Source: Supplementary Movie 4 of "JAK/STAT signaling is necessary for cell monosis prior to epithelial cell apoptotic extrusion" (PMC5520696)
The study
Each ovarian follicle is a germline cyst surrounded by a single-layered epithelium of follicle cells. Specialised polar cells at each follicle pole start out in excess and are reduced by apoptosis to exactly two. The authors use fixed tissue, live imaging and genetics to study how the extra cells are removed and what JAK/STAT signalling does in it.

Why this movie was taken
To follow a group of three polar cells live, in a cultured stage 3 follicle with no knockdown. The view is along the apical-basal axis of the cells. Left: ECad:GFP (label ECadh:GFP), marking adherens junctions, at the subapical level. Middle: PH:chFP, used to show cell outlines, at the lateral level. Right: merge, ECad green and PH magenta, so the two colours come from different depths. Single 1 µm confocal slices, every 1.5 min for 190.5 min; played at 7 frames per second. No clock or scale bar is visible in the frames supplied.

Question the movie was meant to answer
How do the shapes, junctions and outlines of the three polar cells and their neighbours change over time, and what becomes of the extra polar cell?

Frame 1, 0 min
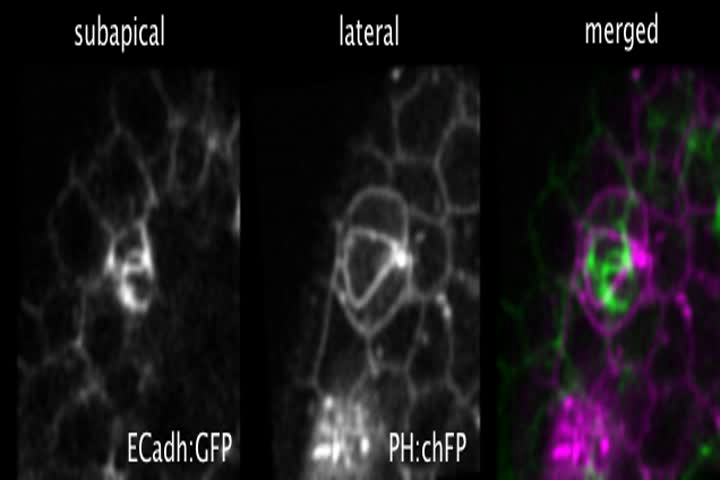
A cluster of three polar cells, one more than the follicle will keep, sits at the pole of a stage 3 follicle among epithelial neighbours. From other work, polar cells secrete Unpaired, which activates JAK/STAT in nearby follicle cells and patterns terminal fates; surplus polar cells die by caspase-dependent apoptosis. The system must remove a cell while keeping the epithelium sealed. With no knockdown here, the movie follows the normal process: adherens junctions report apical attachment, and the PH membrane marker reports lateral shape.

The three cells are already unequal. Laterally, a triangular cell lies between a domed neighbour and another that curves around its opposite side. Its outline is brighter than most surrounding membranes and partly doubled, as if a thin sheet of neighbouring cell runs alongside it. It is probably the surplus cell, already being enwrapped, though one slice cannot prove enclosure or death. Intense PH signal at one corner suggests piled-up or folded membrane where cells meet. Subapically, E-cadherin is far stronger in the cluster than between ordinary follicle cells, and it traces small, tight contours, consistent with strong mutual adhesion and narrow apices. Because the markers come from different depths, their offset in the merge does not mean that junctions have separated from membranes.

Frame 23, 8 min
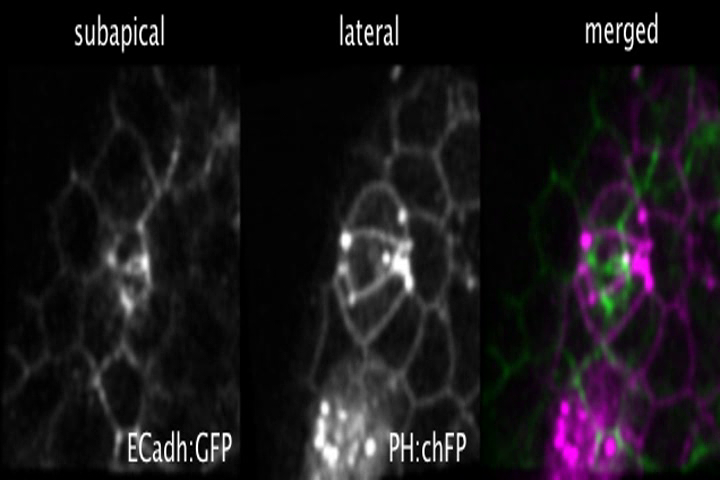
The middle polar cell's surface is remodelling while the cell itself stays in place. It briefly rounds up at about 2 min, then becomes angular again, so its shape fluctuates and it has not yet steadily shrunk. The more lasting change is at its corners. PH-marked membrane builds up at the already intense corner, and by 6–8 min new foci appear where the cell meets its partners on the opposite side. These foci are probably folded membrane or the edges of neighbouring polar cells pushing around it; small blebs are also possible. They fit progressive enwrapping, but do not show that the cell has been enclosed or is dying.

Subapically, by 3–5 min E-cadherin outlines three compartments in a row: a fainter chamber on the domed partner's side, a small ring in the middle and a loop on the curved partner's side. These are most simply the three apices, so the middle cell is still attached apically, though its apex is already narrow. Cluster E-cadherin then weakens by nearly a fifth while ordinary junctions hold steady, which could be early junction loss or a small shift in depth. All three polar cells remain, and the surrounding epithelium looks continuous.

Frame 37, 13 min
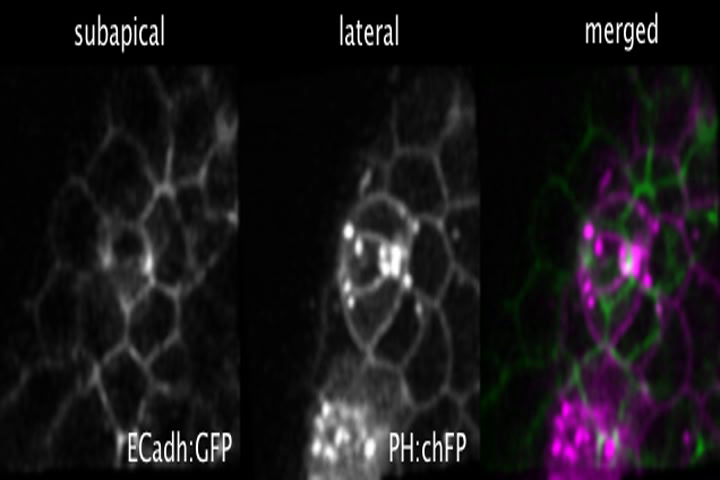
The middle polar cell is rounding up between its two partners, and this time the change lasts. Its angular border with the curved neighbour becomes a smooth bowl by 10 min and stays bowed through 13 min, as expected if the cell's own cortex contracts, its partners wrap and squeeze it, or both. PH-marked membrane on the cluster's side facing the epithelium thickens into a clump that cuts into the cell's clear interior, then resolves into closely packed foci. At 13 min another focus lies just inside its opposite side. These are probably infolded membrane or neighbour protrusions; blebs of a cell starting apoptosis would look similar, and fragmentation is not evident.

Subapically, the clearest E-cadherin ring at 10–12 min is the compartment on the domed partner's side, which by 13 min persists mainly as two strong sides; the small middle ring is hard to resolve. Cluster E-cadherin has fallen to about 60% of its starting level, but ordinary follicle-cell junctions sharpen simultaneously, as a focal shift would produce, so junction loss is not established. The middle cell is still present, and the surrounding epithelium remains continuous.

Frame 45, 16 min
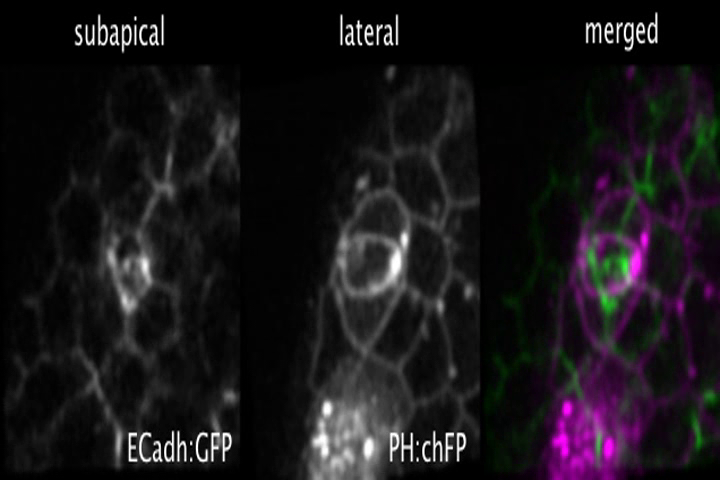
The middle polar cell has become a smooth, nearly closed oval, and its two partners now seem to hold it between them at the lateral level. By 14 min, partner membranes run just outside its brighter outline on both flanks, the double contour expected if thin sheets are wrapping it. A single slice still cannot show closure above and below.

The cell has not shrunk here. The clump that cut into it retreats to the epithelium-facing border by 14 min and flattens into a crescent by 16 min, while most opposite foci disappear. This favours transient membrane folds or neighbour edges over apoptotic fragmentation, although movement out of the slice could contribute.

Subapically, cluster E-cadherin breaks into small bright spots and loops at 14 min, then forms a tapered contour around a smaller ring at 16 min. Cluster junctions brighten while many ordinary junctions fade, the reverse of the change at 13 min, so the focal plane probably moved back toward the cluster's junctions; apical constriction is possible but not needed to explain it. Adhesion is retained.

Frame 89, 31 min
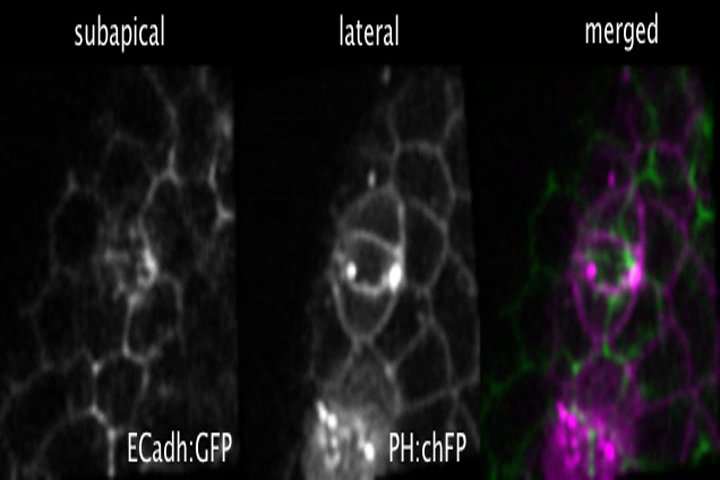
The middle polar cell stays held between its two partners while its shape keeps changing, so this is still a struggle at the cell's surface and not yet its removal. It is squarish at 18 min, rounded at 21, more angular at 26, round at 29 and lens-shaped by 31. The rounding I called lasting at 13 min was therefore one phase of this fluctuation. Its clear interior narrows slightly from side to side, but steady shrinkage is not established.

PH-marked membrane repeatedly concentrates on opposite flanks, where the partners' edges approach each other around the cell; the epithelium-facing accumulation persists throughout. This probably reflects wrapping edges or folded membrane, though small blebs remain possible.

Subapically, E-cadherin keeps a compact, tapered contour until 26 min, then breaks into a spotty mesh by 29–31. Ordinary junctions sharpen meanwhile, so cluster junctions may be remodelling, but a change in depth or tilt could contribute. The surrounding epithelium remains continuous.

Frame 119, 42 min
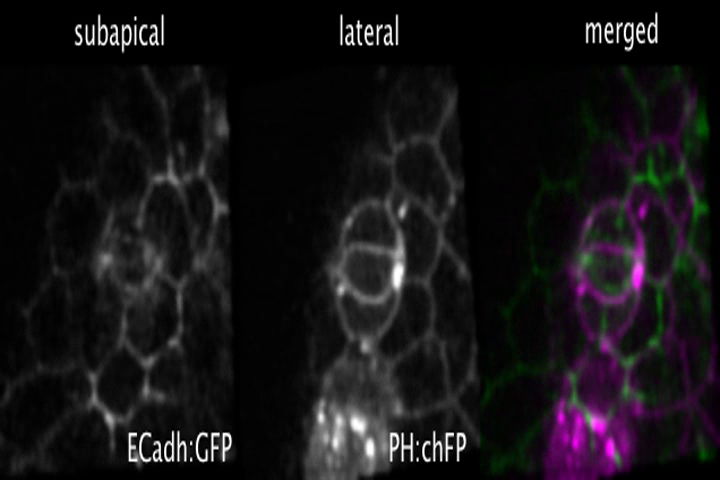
The middle polar cell relaxes back to a broad, clear profile, so its partners have not yet squeezed it down. The narrowing I noted at 31 min was reversible. The focus inside its outer flank slides along the border with the curved partner until 35 min, then sits at the outer corner, where the cells meet, from 36 min. A stable apoptotic fragment is therefore less likely than a mobile membrane fold or wrapping edge, though single slices cannot track it fully. The epithelium-facing accumulation persists, marking a lasting site of membrane folding or overlap. By 42 min the border with the domed partner has flattened, while the curved partner still cups the opposite side; this probably reflects shifting cortical tension.

Subapically, E-cadherin gathers into a compact patch at 38 min, then opens into a spotty ring at 40 and a fainter, wider one by 42, with strong spots on opposite sides. At 42 min the cluster is at its dimmest so far just as ordinary junctions are at their sharpest, so a change in focal depth is the simplest cause and real relaxation of the apices is not shown. All three cells remain, without fragmentation.

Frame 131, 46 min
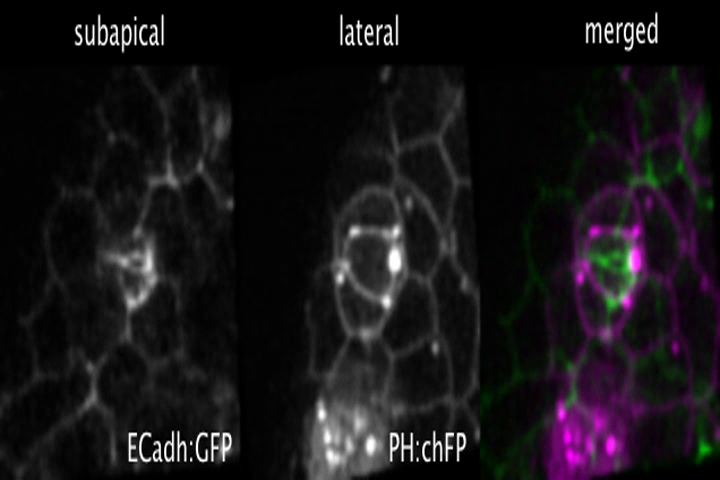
The two partner polar cells wrap further around the middle one, whose surface is again pulled into corners. The middle cell rounds into a distinct ring by 43–44 min. The domed partner's membrane now continues down its outer flank, separated from the ring by a thin gap, to meet the curved partner at a bright PH focus. By 46 min an outer contour also runs just outside the epithelium-facing flank, so in this slice the partners nearly enclose the cell. Closure above and below remains unproven.

The epithelium-facing PH accumulation spreads along that flank at 43–44 min, then condenses by 46, when foci mark the corners of a now flat-topped, tapered cell. These foci are probably folds or wrapping edges under tension; the cell's interior stays clear and unfragmented.

Subapically, E-cadherin strengthens first on the epithelium-facing side, then by 46 min shows a small ring beside a tapered loop. The cluster brightens by about 60% within 5 min while ordinary junctions fade, so the focal plane has probably returned to the cluster's junctions rather than the apices newly constricting. The small middle ring indicates that the middle cell's apex is still there.

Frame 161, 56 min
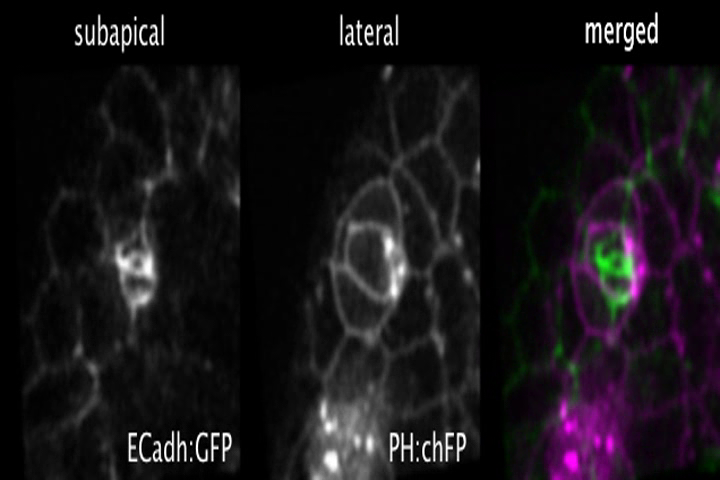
The two partner polar cells now cover the middle cell's outer flank smoothly, while membrane folding concentrates on the side facing the epithelium. The outer-corner PH focus persists until 53 min and is gone by 55. There, a thin gap now separates the middle cell's curved outline from the partners' outer contour, and a short membrane marks where the partners meet. Opposite, the PH accumulation lengthens along the flank from 48 min, then resolves by 55–56 min into foci spread over closely spaced membranes. These are probably ruffled wrapping edges. Blebs remain possible, but the interior stays clear and of similar size, so wrapping is advancing without evident shrinkage or fragmentation.

Subapically, E-cadherin dims at 49 min, then from about 51 resolves three compartments in a row: a faint chamber on the domed partner's side, a strong small ring, and a loop on the curved partner's side. The small ring lies within the middle cell's lateral outline and between the partners' compartments, so it is most likely the middle cell's apex, tightly constricted but still attached. Ordinary junctions fade mainly on the epithelium-facing side, so tilt may affect brightness, but all three apices are present.

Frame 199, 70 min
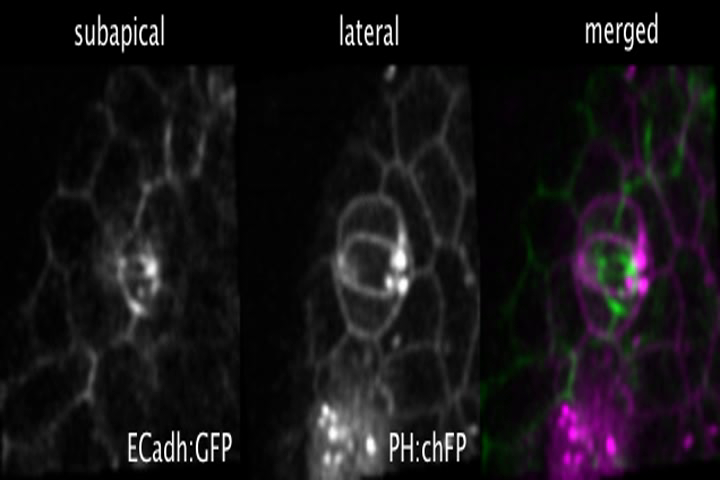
The partner polar cells keep reshaping the middle cell's surface, and by 70 min it is flattened between them. Membrane folding reappears on the outer flank, where PH foci sit at the corner next to the domed partner from 59 to 68 min, so the smooth coverage I described at 56 min was temporary. The middle cell draws partly away from this flank at 61–63 min, then foci stud several points around it at 65. By 70 the outer foci have gone, and intense foci crowd the epithelium-facing flank, with a bright tail along the domed partner. Wrapping edges or folds repeatedly assembling and dispersing would explain this; blebbing is now harder to dismiss. The cell's interior remains clear, and its flattening comes with sideways broadening, so volume loss is unproven.

Subapically, E-cadherin keeps the small middle ring between the partners' contours through 68 min, and its centre even opens slightly at 67–69. The middle cell's apex is therefore held narrow but is not steadily closing. The dimmer, spotty pattern at 70, with ordinary junctions about as sharp as before, could be tilt, a small depth change or brief remodelling.

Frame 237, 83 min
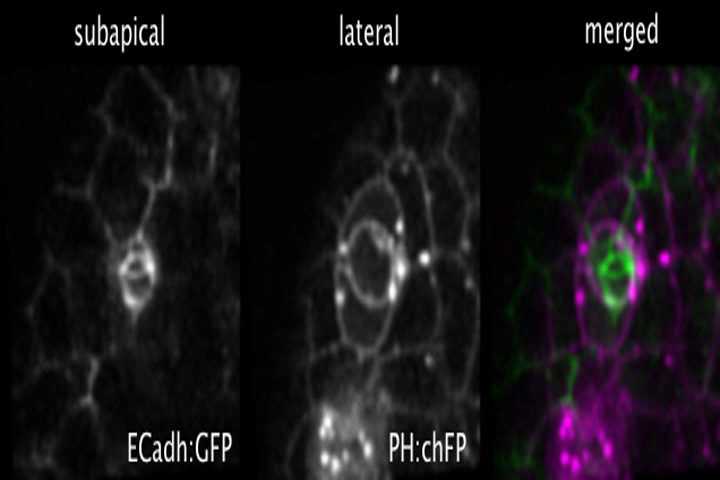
The middle polar cell escapes its flattened state and becomes a smooth upright oval, so the compression at 70 min was reversible and its partners still have not shrunk it. It rounds by 74 min, when a short membrane where the two partners meet bridges the gap to their outer contour, then looks smaller at about 78 before broadening again by 81–83. PH foci on the epithelium-facing flank merge into a crescent at 74–77 min and separate again. At 83 min, outer-flank foci lie on the partners' contour, outside the middle cell's clear, unfragmented interior. That position favours wrapping edges or folds over blebs.

New foci also appear along ordinary follicle-cell borders at 81–83 min, including a strong one beside the cluster. A shed fragment is possible, but the scatter suggests local membrane folds or vesicles; a depth change could contribute.

Subapically, E-cadherin shifts from an uneven arc at 77–79 min to sharply defined contours by 83: the small middle ring again sits between the domed partner's small compartment and the curved partner's larger loop. All three apices are narrow and strongly adherent, so the middle cell has not yet detached.

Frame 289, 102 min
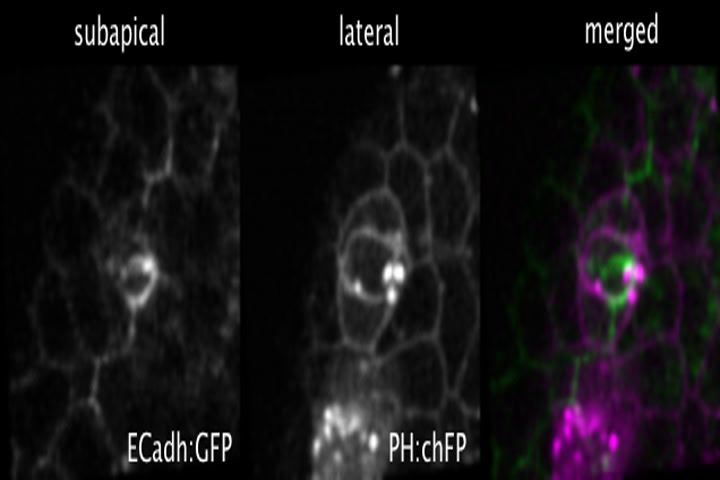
The middle polar cell's lateral body still resists removal, but its apex begins to disappear. The cell becomes squarish at 86 min, tapered at 89, a tilted oval at 92 and rounder by 96–98, so its partners and its own cortex keep deforming it without shrinkage. PH-marked membrane first lies along the epithelium-facing flank as a band, gathers into a bulging focus by 98, and by 102 forms a tight group of intense, rounded bodies, with another focus on the border with the curved partner. These could be apoptotic blebs or wrapping edges pinching off membrane; the clear interior argues against wholesale breakdown. The focus beside the cluster at 83 min is gone by 86, so it was probably a transient fold or vesicle.

Subapically, the small middle ring last shows a clear open centre at about 87 min. From 91 to 96 the partners' two loops are separated only by a thick E-cadherin bar; at 98–99 a ring is barely traceable there, and by 102 mainly the curved partner's loop is visible. The middle cell's apex is probably closing, which would bring its partners' junctions together. The cluster also dims from 100 min, so a depth change probably hides the domed partner's loop, and complete detachment is not yet shown.

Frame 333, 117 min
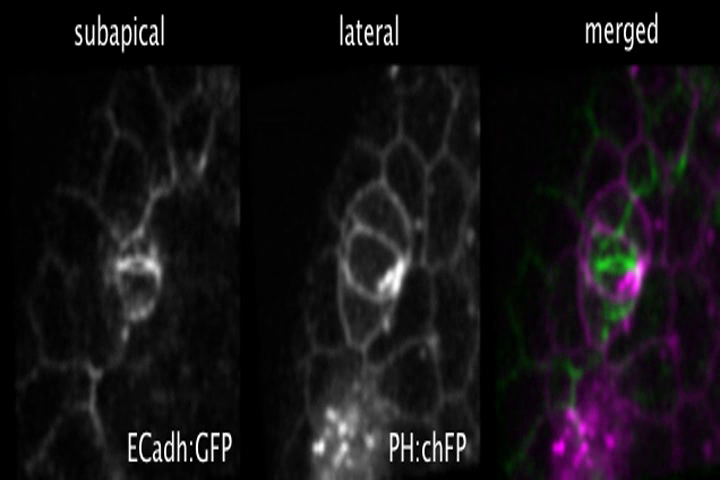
The middle polar cell survives another cycle of deformation, and its PH-marked bodies behave more like mobile membrane than debris from a cell breaking up. Its borders with the two partners straighten by 107 min, making it broad and angular, and by 117 it is a smooth tilted oval with a clear interior and no convincing loss of size. The tight foci on the epithelium-facing flank spread apart by 115 min, then merge into a thick band along that flank by 117. Another focus sits on the domed partner's border from 109 to 115 min and is then gone. Wrapping edges or folds being gathered and released would explain this; small blebs remain possible.

Subapically, E-cadherin becomes faint and irregular at 107–109 min while ordinary junctions briefly sharpen, probably a depth change. It condenses by 115 and resolves at 117 into two loops separated by one thick bar. The loops lie where the partners' apices lay before, with no open ring between them, so the middle cell has probably detached, or nearly detached, from the apical junctions while its lateral body keeps its full size. A constricted remnant could still hide within the bar.

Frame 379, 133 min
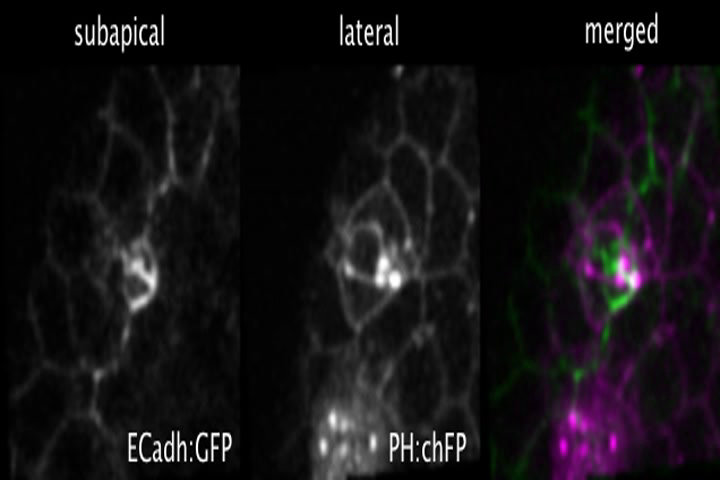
The middle polar cell now loses much of its lateral profile, the first shrinkage in this movie that clearly exceeds its earlier fluctuations. It stays a broad oval until about 125 min, narrows by 128, and between 131 and 133 min contracts to a small ring, while the two partners keep sizeable clear profiles. This probably marks the start of its collapse, although movement through the slice could exaggerate it and recovery is still possible.

PH-marked membrane on the epithelium-facing flank separates into paired bodies at 120–122 min, condenses by 128, then forms two thick bars at 131, one cutting across the cell's side. By 133 min rounded bodies crowd there, with another focus opposite. Apoptotic blebbing or pinching by wrapping edges now seems more likely than simple folding, which weakens my 117 min reading.

Subapically, from 120 to 129 min E-cadherin shows just two loops sharing a single bar, as if the partners' apices were already joined directly. The middle cell's apex has thus left this level before its lateral body gives way, so apical detachment appears to precede collapse. By 133 min the domed partner's loop blurs, leaving a smaller, skewed ring strongest toward the epithelium; no gap opens.

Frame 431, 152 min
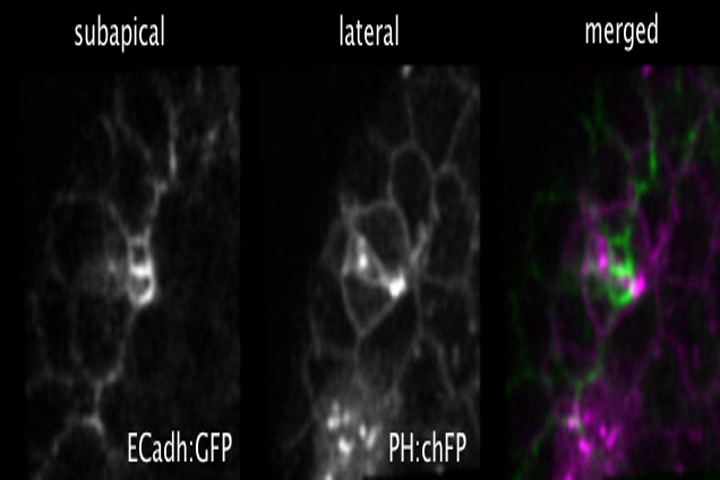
The middle polar cell collapses, and its two partners close together over the space it held. The small ring left at 133 min has lost its clear interior by 137, replaced by intense PH-marked bodies that string out diagonally between the partners through 143–146 min. This fits apoptotic shrinkage and fragmentation, with the partners squeezing the remains. The lack of recovery makes a mere focal shift unlikely. By 152 min the partners look fuller and nearly meet along a straight border, leaving a thin wedge with an elongated body at its outer end and one intense body at the epithelium-facing corner. Those are probably remnants being pushed aside; engulfment is not shown. A small profile, probably a follicle cell, now abuts the cluster's outer flank.

Subapically, E-cadherin blurs into an irregular patch at 137–146 min that runs along the line of PH bodies, then resolves into two small loops sharing a strong bar. These lie where the partners' loops lay before the collapse and are most likely the survivors' apices, joined directly, consistent with the middle cell having detached earlier. Hazy E-cadherin on the outer flank may be junction protein carried off with the remnants or internalised. The epithelium stays sealed.

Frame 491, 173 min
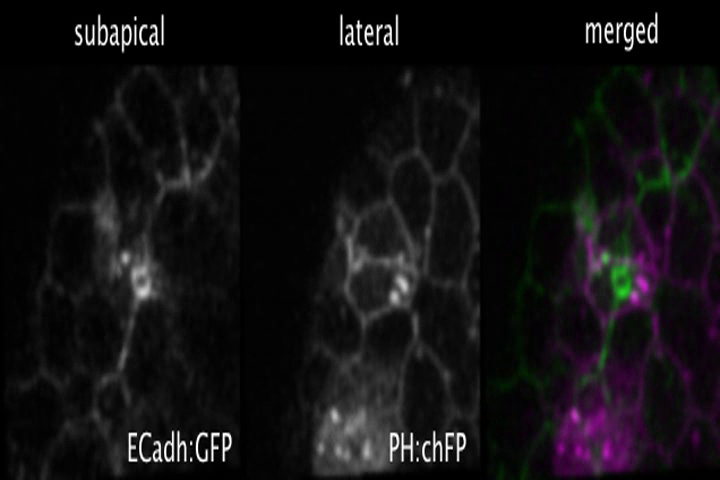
The two surviving polar cells seal together where the third used to lie, and its remains are pushed out sideways toward both margins of the pair. From 156 to 162 min part of the outer PH body slides along the domed partner's outer flank, leaving a small triangular remnant at the outer end of the shared border. By 173 the partners share one nearly straight border and both are rounder, as expected once the corpse no longer wedges them apart.

The intense body at the epithelium-facing corner splits in two by 166 min and becomes a group of smaller, partly ring-like bodies by 173, apparently within the curved partner's outline. Other foci appear just outside the pair at 169, then fade. The remnants are probably membrane-bound apoptotic fragments; they could be engulfed or still in a pocket between cells, which one slice cannot distinguish.

Subapically, the two loops persist to about 162 min; the domed partner's then fades, leaving one small ring by 173. Cluster E-cadherin drops by about a third, so tilt, depth or brief remodelling may hide that loop. A separate spot leaves the cluster's outer side at 162–166 min and could be junction material from the dead cell. Hazy E-cadherin lies beside the outer remnant. No gap opens.

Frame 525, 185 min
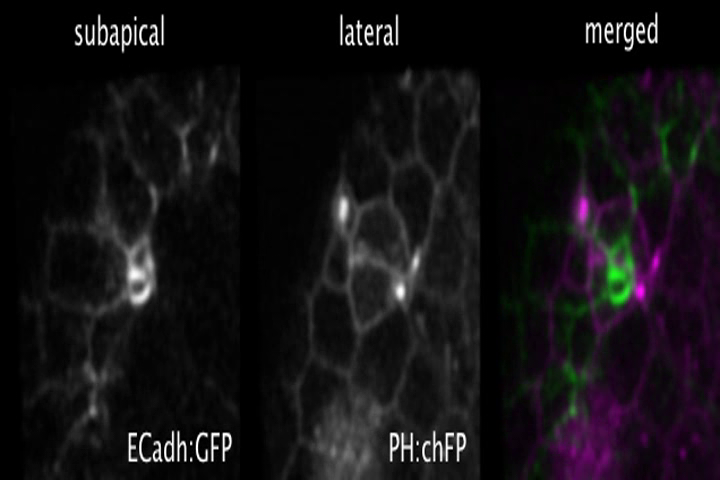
The two surviving polar cells settle into a joined pair while the dead cell's remnants sit at the pair's margins. They keep one short shared border and clear interiors throughout. PH-marked bodies on the epithelium-facing side regroup between 175 and 183 min. By 185 they have become one intense corner body and a slender one along the follicle-cell border just outside the pair, so some fragments are probably moving into or between neighbouring cells. Uptake by those neighbours is plausible but not shown.

Another intense PH body brightens by 177 min on the domed partner's outer side and elongates by 185. It lies beside the hazy E-cadherin, near where the outer fragment slid earlier, so it is probably that fragment, now outside the polar-cell pair; a membrane fold entering the slice is less likely.

Subapically, E-cadherin is blurred at 175 min, then condenses into two joined loops by 185. The domed partner's loop has therefore returned, and its fading by 173 was not loss of that apex; a shift in depth or tilt is the likely cause. No gap opens.

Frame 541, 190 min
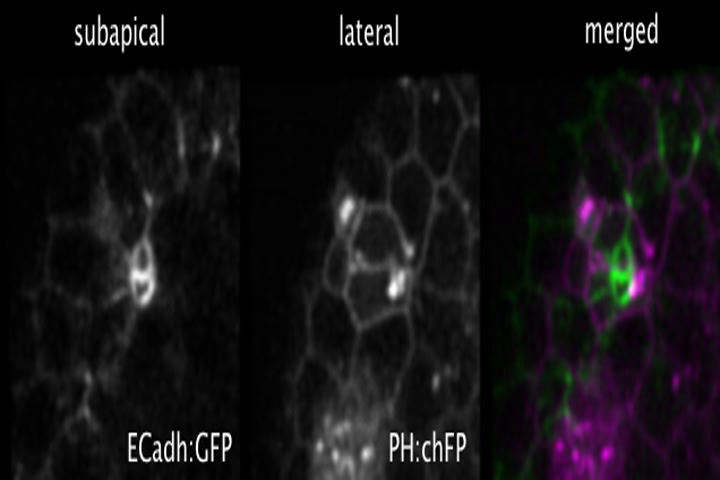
The two surviving polar cells now form a stable pair, with the third cell's remains still being cleared at their margins. They keep a short, nearly straight shared border as they round up at 187–189 min and become more angular by 190, so the space left by the dead cell stays closed.

The PH-marked corner body enlarges from 187 min and becomes a lobed pair by 190, at the curved partner's epithelium-facing edge and partly inside its outline in this slice. That position could mean uptake by a surviving polar cell, a pocket between cells, or a follicle cell's process indenting the corner. A companion movie from this study is described as showing follicle cells engulfing and digesting such corpses, which favours the neighbours. The slender body outside rounds into a focus, then dims against the domed partner's border. The outer PH body persists beside hazy E-cadherin, consistent with a second, uncleared remnant.

Subapically, E-cadherin sharpens into two elongated loops sharing a strong bar, most simply the survivors' directly joined apices. The movie therefore supports reduction from three polar cells to two without a visible gap; final degradation of the remains is not shown.

